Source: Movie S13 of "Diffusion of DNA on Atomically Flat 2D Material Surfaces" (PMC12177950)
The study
The authors use single-molecule fluorescence microscopy and computer simulations to study how individual DNA molecules interact with flat crystals of hexagonal boron nitride (hBN). No cells are involved.

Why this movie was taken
It is the last of a control series in which a blank buffer, free Cy3 dye at 10 pM, free Cy3 at 100 pM, and then 7-nucleotide single-stranded DNA at 100 pM were introduced on hBN. This file should be the DNA step. The DNA (CCTCCTC) carries one Cy3 dye, shown as white signal on a dark background. An exfoliated hBN flake on a glass coverslip lies under a droplet of buffer (10 mM Tris-HCl pH 8.0, 50 mM NaCl, no oxygen scavenger or photostabiliser). Single panel, wide-field epifluorescence, 532 nm excitation, EMCCD camera; the paper states a 100 ms frame time for its recordings. The printed clock runs from 00:00 to 00:49, apparently min:s, over 250 frames. Scale bar 10 µm.

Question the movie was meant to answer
What does the fluorescence signal on and around the flake look like with labelled DNA present, and how does it behave over time?

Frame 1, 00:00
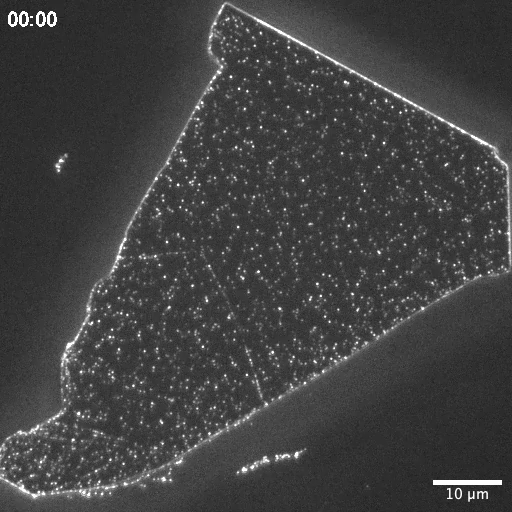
Short single-stranded DNA has already gathered on the hBN crystal: about 900 separate Cy3 spots, roughly 0.45 per µm², are scattered across its flat face, while the surrounding glass is nearly bare. Each strand is a flexible, negatively charged chain of seven pyrimidines with one dye. In solution it diffuses too fast to form a sharp spot in a roughly 100 ms exposure, so a spot implies a molecule held at, or moving slowly along, the surface. Bases are known to adsorb on hBN through van der Waals and stacking contacts, and in simulations the strand still slides easily on the perfect lattice (PMC6787186). Glass, also negative, should repel DNA.

The crystal's rim and some straight lines across its face are brighter still. In the control movies the same crystal is almost dark in blank buffer, rim and lines included, so native defect emission and scattered light contribute little. Free Cy3 at the same concentration, going by file order, gives a faint mottled haze and a weaker rim rather than sharp spots, so the DNA is what slows the dye down enough to be seen. The lines are probably atomic steps, cracks or folds; long duplex DNA also prefers etched edges of hBN (PMC10885193). The few bright off-flake patches, dark in the blank, are probably small hBN fragments.

The experiment asks whether bound strands stay put, slide, collect at edges, or leave, and whether solution replaces them. Without photostabiliser, Cy3 bleaching or blinking can mimic departure. One frame cannot show motion.

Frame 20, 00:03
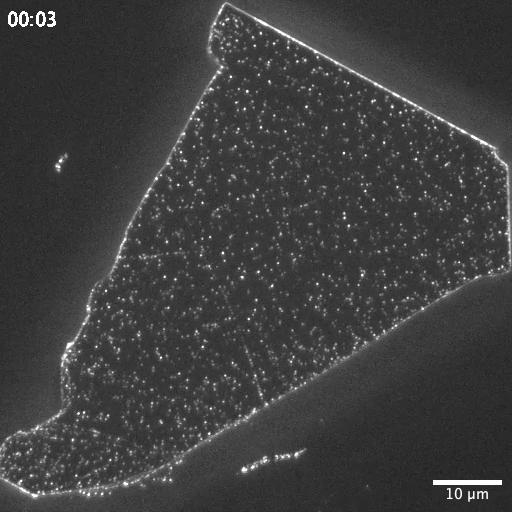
Most bound strands are holding their places. From one second to the next about three-quarters of the spots on the crystal face are still at the same site, and about two-thirds of those seen at 00:00 still have a spot there at 00:03, against some six per cent expected by chance. The strands are therefore mostly trapped, probably at lattice defects, which in other work are said to bind DNA temporarily on hBN (PMC13195644). A mobile minority wanders: some bright spots can be followed over successive 0.2 s frames as they step short distances and stay within a micrometre or two. Sliding along the surface is thus visible directly, alongside any blinking or exchange with solution.

The row running inward from the left rim and the lower oblique line stay lit, and the rim holds most of its signal. The middle part of the long oblique line dims while the part just above it remains, so its emitters leave, bleach or blink piece by piece. About a tenth of the DNA signal on the face has gone by 00:03, although the spots are nearly as numerous, so loss already slightly outruns resupply.

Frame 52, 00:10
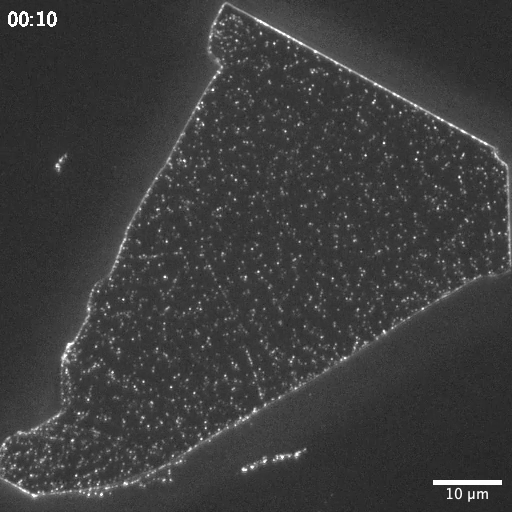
The crystal is slowly losing signal while most of its strands stay trapped. About four-fifths of the spots keep their site over one second, and about three-fifths of those seen at 00:03 still have a spot there at 00:10. By then the DNA signal on the face has fallen by nearly a fifth since 00:03, with almost as many spots but dimmer ones, so supply from solution does not fully make up for bleaching and departure. The change of positions that does occur comes at least partly from a minority of strands shuffling within patches a micrometre or so across.

The linear features vary separately. The lower oblique line stays in place throughout, the row from the left rim loses part of its brightness, and the middle of the upper oblique stretch, dim at 00:03, fills in again. A short slanting row just inside the left rim becomes one of the stronger lines at about 00:08–00:10. These lines are probably steps or cracks that hold successive strands, although blinking emitters fixed there would look similar.

The rim dims too, at about the pace of the face, which fits bleaching everywhere. The glass still holds almost nothing, so retention remains specific to hBN.

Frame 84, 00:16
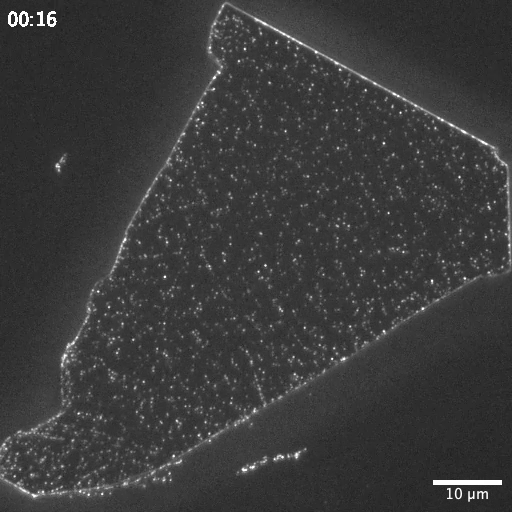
The same two behaviours continue: most strands sit at fixed sites, and the whole labelled population fades. By 00:16 the DNA signal on the face is about 15% lower than at 00:10 and roughly 40% below its starting value, with only slightly fewer spots, so individual sites have become dimmer. Bleaching that solution does not fully replace explains this most simply.

A bright spot in the left-central part of the crystal holds one position at almost constant brightness for the whole six seconds. It is not exceptional in staying put, since about three-fifths of the spots seen at 00:10 still have a spot at their site at 00:16. Its unusual brightness suggests more than one strand or a long-lived dye at a deep trap. A native hBN emitter is unlikely, because nothing comparable shows in blank buffer, though the label could have switched that site on.

The inner half of the lower oblique line dims strongly while its outer half near the rim stays lit. The row from the left rim dims further. The upper part of the upper oblique stretch stays as bright as before, so it gains prominence against the fading face. This supports fixed linear features, probably steps or cracks, whose segments gain and lose strands, though blinking remains possible.

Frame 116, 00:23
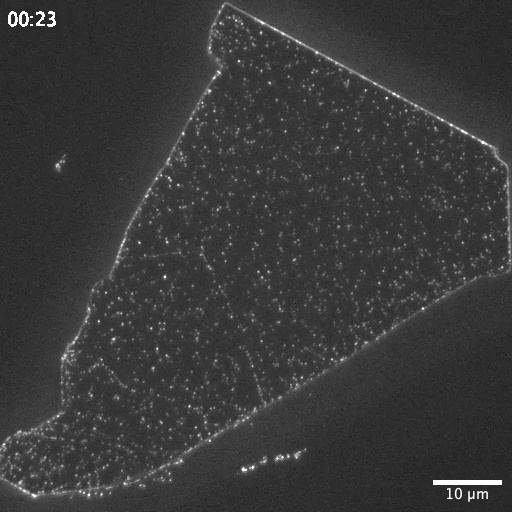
Trapped strands still dominate the crystal face, and its signal keeps draining: by 00:23 the DNA signal is another 15% lower than at 00:16 and about half its starting value. Around three-fifths of the spots seen at 00:16 still have one at the same site, so the fading is mainly a loss of light from occupied places rather than a wholesale rearrangement.

The main local event is in the lower-left part, where the slanting row just inside the rim joins spots running down its other side into one bent row, most continuous at 00:22–00:23. Its inner arm briefly looks like an unbroken streak, as strands sliding along a step within one exposure might look, though closely spaced fixed emitters would do the same. The lower oblique line stays occupied. The row from the left rim, far brighter at the start, is steady or slightly fainter and stands out only because the face around it dims. The upper oblique stretch is most continuous around 00:20, then becomes more broken.

Strands probably visit the same steps, cracks or folds, where contact with both a terrace and an exposed edge could hold DNA longer than the flat face does. The left-central spot has now stayed put and steady since 00:00. The glass remains nearly bare.

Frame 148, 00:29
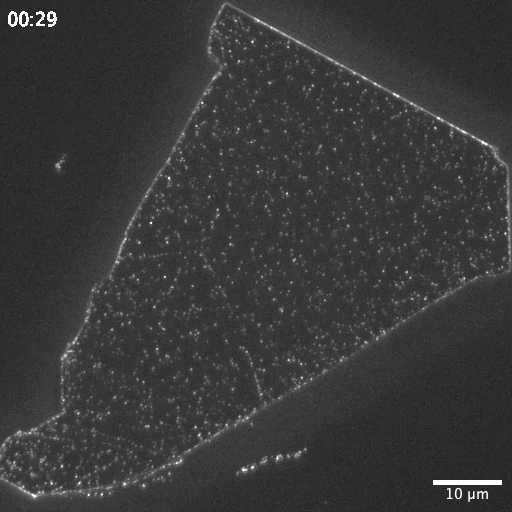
The crystal goes on fading slowly, by about a tenth from 00:23 to 00:29, while most strands keep their places: roughly three-fifths of the spots seen at 00:23 still have one at the same site. The lower oblique line and the row from the left rim stay recognisable. The upper oblique stretch fills and breaks up, linking up fairly well near 00:25 and again at 00:29, though its brighter upper part ends dimmer. Its repeated return along one path supports a fixed step or crack visited by successive strands, though blinking of bound dyes would also fit.

The bent row in the lower-left part loses the continuous streak of its inner arm within about a second and that arm thins to separate spots. Its outer arm, nearer the rim, stays lit to about 00:26 and is weaker but still visible at 00:29. The path therefore lasts, and its filling changes.

The left-central spot, steady since 00:00, falls within about half a second near 00:27 to roughly 60% of its brightness, stays low for about two seconds, and partly recovers at the same place by 00:29. A small number of dyes at one trap, with one lost or switched off and another arriving or switching on, would give such a step. One fluctuating emitter would fit too.

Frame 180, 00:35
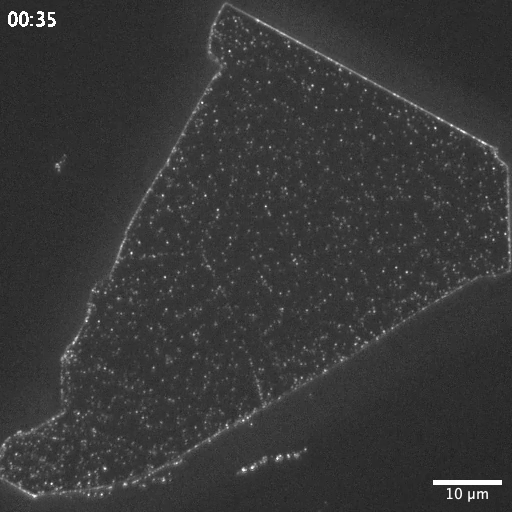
The crystal continues its slow decline with no new phase: by 00:35 the DNA signal on the face is about a tenth lower than at 00:29 and less than half its starting value, with fewer and dimmer spots. Most strands remain at fixed sites, about three-quarters from one second to the next, and a minority wander within small patches. The glass is nearly bare.

Resupply from solution must be weak. At 100 pM, an undepleted solution could deliver by diffusion roughly a thousand strands per second to a crystal this size, enough to hold the population constant if most encounters stuck. The decline shows this does not happen: the solution may be depleted or bleached near the surface, or most encounters may be too brief to see. Bright spots that appear where nothing lay nearby during the previous second are rare, of the order of one per second over the whole crystal by a strict count. Local sliding, capture and blinking therefore probably explain most of the position changes.

The lower oblique line keeps its position, with its inner half much fainter than its outer half. The row from the left rim holds steady, and from about 00:33 one strand jiggles on and around it over roughly half a micrometre. The upper oblique stretch is broken into pieces, and the left-central spot brightens and dims in place.

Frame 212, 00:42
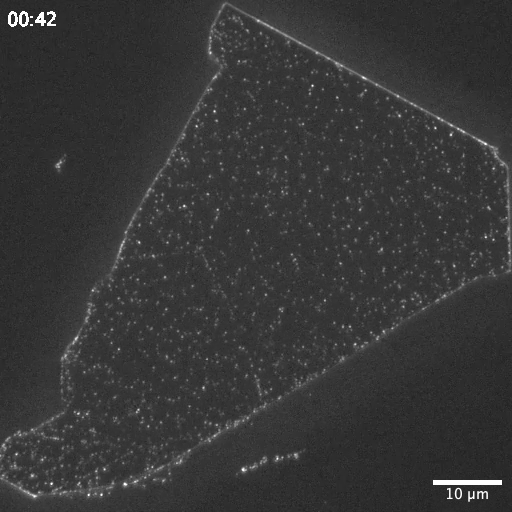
Strands now light up again at a few fixed sites in the lower-left part of the crystal while the face as a whole keeps fading, by about a tenth from 00:35 to 00:42. A bright emitter beside the lower-left notch stays put throughout; it has been lit since 00:00, so it is an old trap, not a new capture. Two sites further up, bright at the start and dim for much of the movie, brighten again from about 00:38–00:39 and hold for seconds. Their return fits sticky sites, probably point defects, recapturing strands that slide by or arrive from solution, but a dark, fixed dye switching back on would look the same. Most other spots also keep their sites over a second, so these few are brighter examples of a common behaviour.

The strand on the row from the left rim can be followed as it jiggles there and moves off the row by about 00:39–00:40. That shows a linear feature holding a moving strand for seconds and then letting it go.

The lower oblique line is still traceable along its length up to about 00:39. Its inner half then goes dark by 00:41–00:42, leaving a stub near the rim, while the upper stretch is again a dotted row.

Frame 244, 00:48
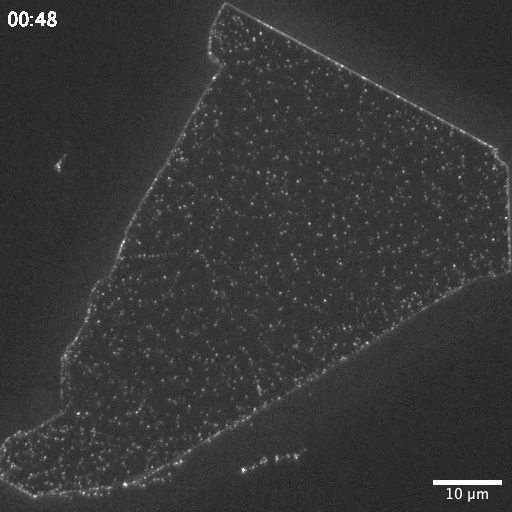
The bound population is now fading only slowly, by about 4% from 00:42 to 00:48, and most of its strands keep their places: about seven in ten spots are still at their site a second later. The signal on the face is a little over a third of its starting value, and the glass stays nearly bare.

The clearest change is at the inner end of the row from the left rim. The gap between that row and the top of the upper oblique stretch, empty for most of the movie, fills from about 00:43, and a bright emitter settles at the corner from about 00:46. By 00:47–00:48 the row is marked almost continuously towards that corner. The upper oblique stretch, most continuous around 00:45–00:46, becomes spotty by 00:48. Two features sharing a corner look more like one bent step or crack than chance alignments, with different segments occupied at different times. Short smears at the corner suggest strands moving along it, but separate landing or blinking would also fit, since no single path is followed across the corner.

The emitter beside the lower-left notch holds its place throughout with little change in brightness, consistent with a deep trap. The blank and free-dye controls show no such sharp, lasting spots, so these emitters are most probably the labelled DNA: a mostly trapped population with a mobile minority.

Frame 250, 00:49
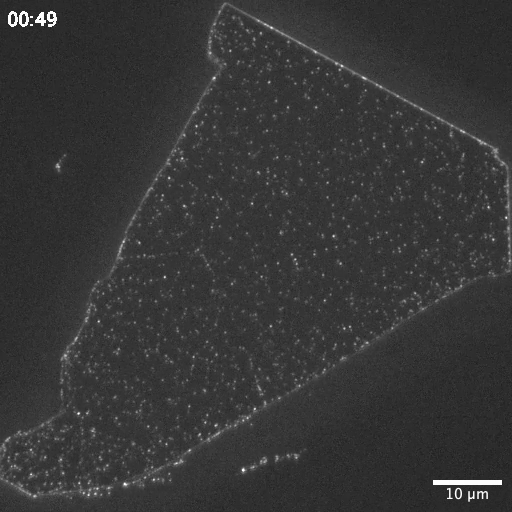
The recording ends with most strands still at their sites: over this last second about seven in ten spots on the crystal face keep their positions, including the left-central one below the row from the left rim and several nearer the middle of the crystal. The rest shift, brighten or vanish, and the glass remains nearly bare. Trapping is therefore the common state, with a mobile or flickering minority.

One emitter near the left rim nearly doubles in brightness at about 00:49 and holds its site to the end. The site was already dimly lit, so this fits a second strand arriving by sliding or from solution, or a fixed dye switching on, more than capture at an empty place.

The row from the left rim thins towards scattered dots as a short segment fills just below the corner it shares with the upper oblique stretch. Strands might have moved around the corner, but independent exchange or blinking explains this equally well. The lower oblique line stays occupied mainly in its outer half, at roughly half its starting contrast. These fixed paths, probably steps or cracks, thus vary in occupancy on top of the same overall loss of signal as the rest of the crystal.

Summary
Short Cy3-labelled DNA strands probably adsorb to hBN through stacking, van der Waals and hydrophobic contacts. At 00:00 about 900 separate emitters already cover the crystal face, while the negatively charged glass stays almost bare throughout, so binding is selective for the crystal. Most strands are held in place: about three-quarters of the spots are at the same site a second later, over half after ten seconds, and about a third after forty, against some six per cent expected by chance. A minority, roughly 15–20% of the spots that can be followed, visibly slide; typical followed strands stay within about 1–2 µm, with an apparent diffusion of about 0.02 µm²/s. Faster strands would be missed. Emitters also line the rim and straight internal paths, probably steps or cracks, whose segments fill and empty. From 00:00 to 00:49 the DNA signal on the face falls by about 65%, and the rim and off-flake fragments lose about as much, while the number of visible spots falls by about a quarter. The crystal's own faint background above the glass hardly changes, so weaker illumination is unlikely to be the main cause; bleaching without full resupply fits best.

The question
With DNA present, dense, sharp emitters cover the crystal, its rim and internal lines are decorated, and the glass is nearly bare (00:00, 00:10, 00:49). The same crystal is almost dark in blank buffer and with the lower dye dose, and shows only a blurred, fast-changing haze with free Cy3 at the DNA's concentration, by file order. The sharp, lasting spots therefore report DNA that holds the dye, not native emitters or dye alone. Over time most spots stay trapped, a minority slide within small patches, and the whole population fades steadily. How much of the remaining turnover is exchange with solution, and how much is blinking, stays unresolved.

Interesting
1. The row from the left rim and the upper oblique line may form one bent step or crack: the gap at their corner stays dark until about 00:43 and is filled by 00:47–00:48. The stretch between the upper and lower oblique lines never fills clearly, so their continuity is less certain. One strand jiggles on and around the row for about five seconds (00:33–00:39) and then leaves it. I am confident of fixed paths, less so of guidance along them. Atomic force microscopy of the same crystal plus faster, sparser tracking would test this.

2. A left-central site is lit from 00:00 at almost constant brightness, drops to about 60% within half a second near 00:27, and then fluctuates in place to 00:49. It could be a deep defect holding a few strands, or one fluctuating emitter. The fixed site is sure, the cause is not. Two dye colours on separate strands would separate these.

3. The lower-left lobe carries about a third more signal per area than the upper interior at 00:00 and about 80% more at the end, because it fades less; spots are also slightly denser near the rim. Those areas may trap more strands or be resupplied faster, or crystal thickness or illumination may differ. Confidence in the difference is fair, in the cause low. Density maps across concentrations, with thickness and illumination calibrated, would test it.

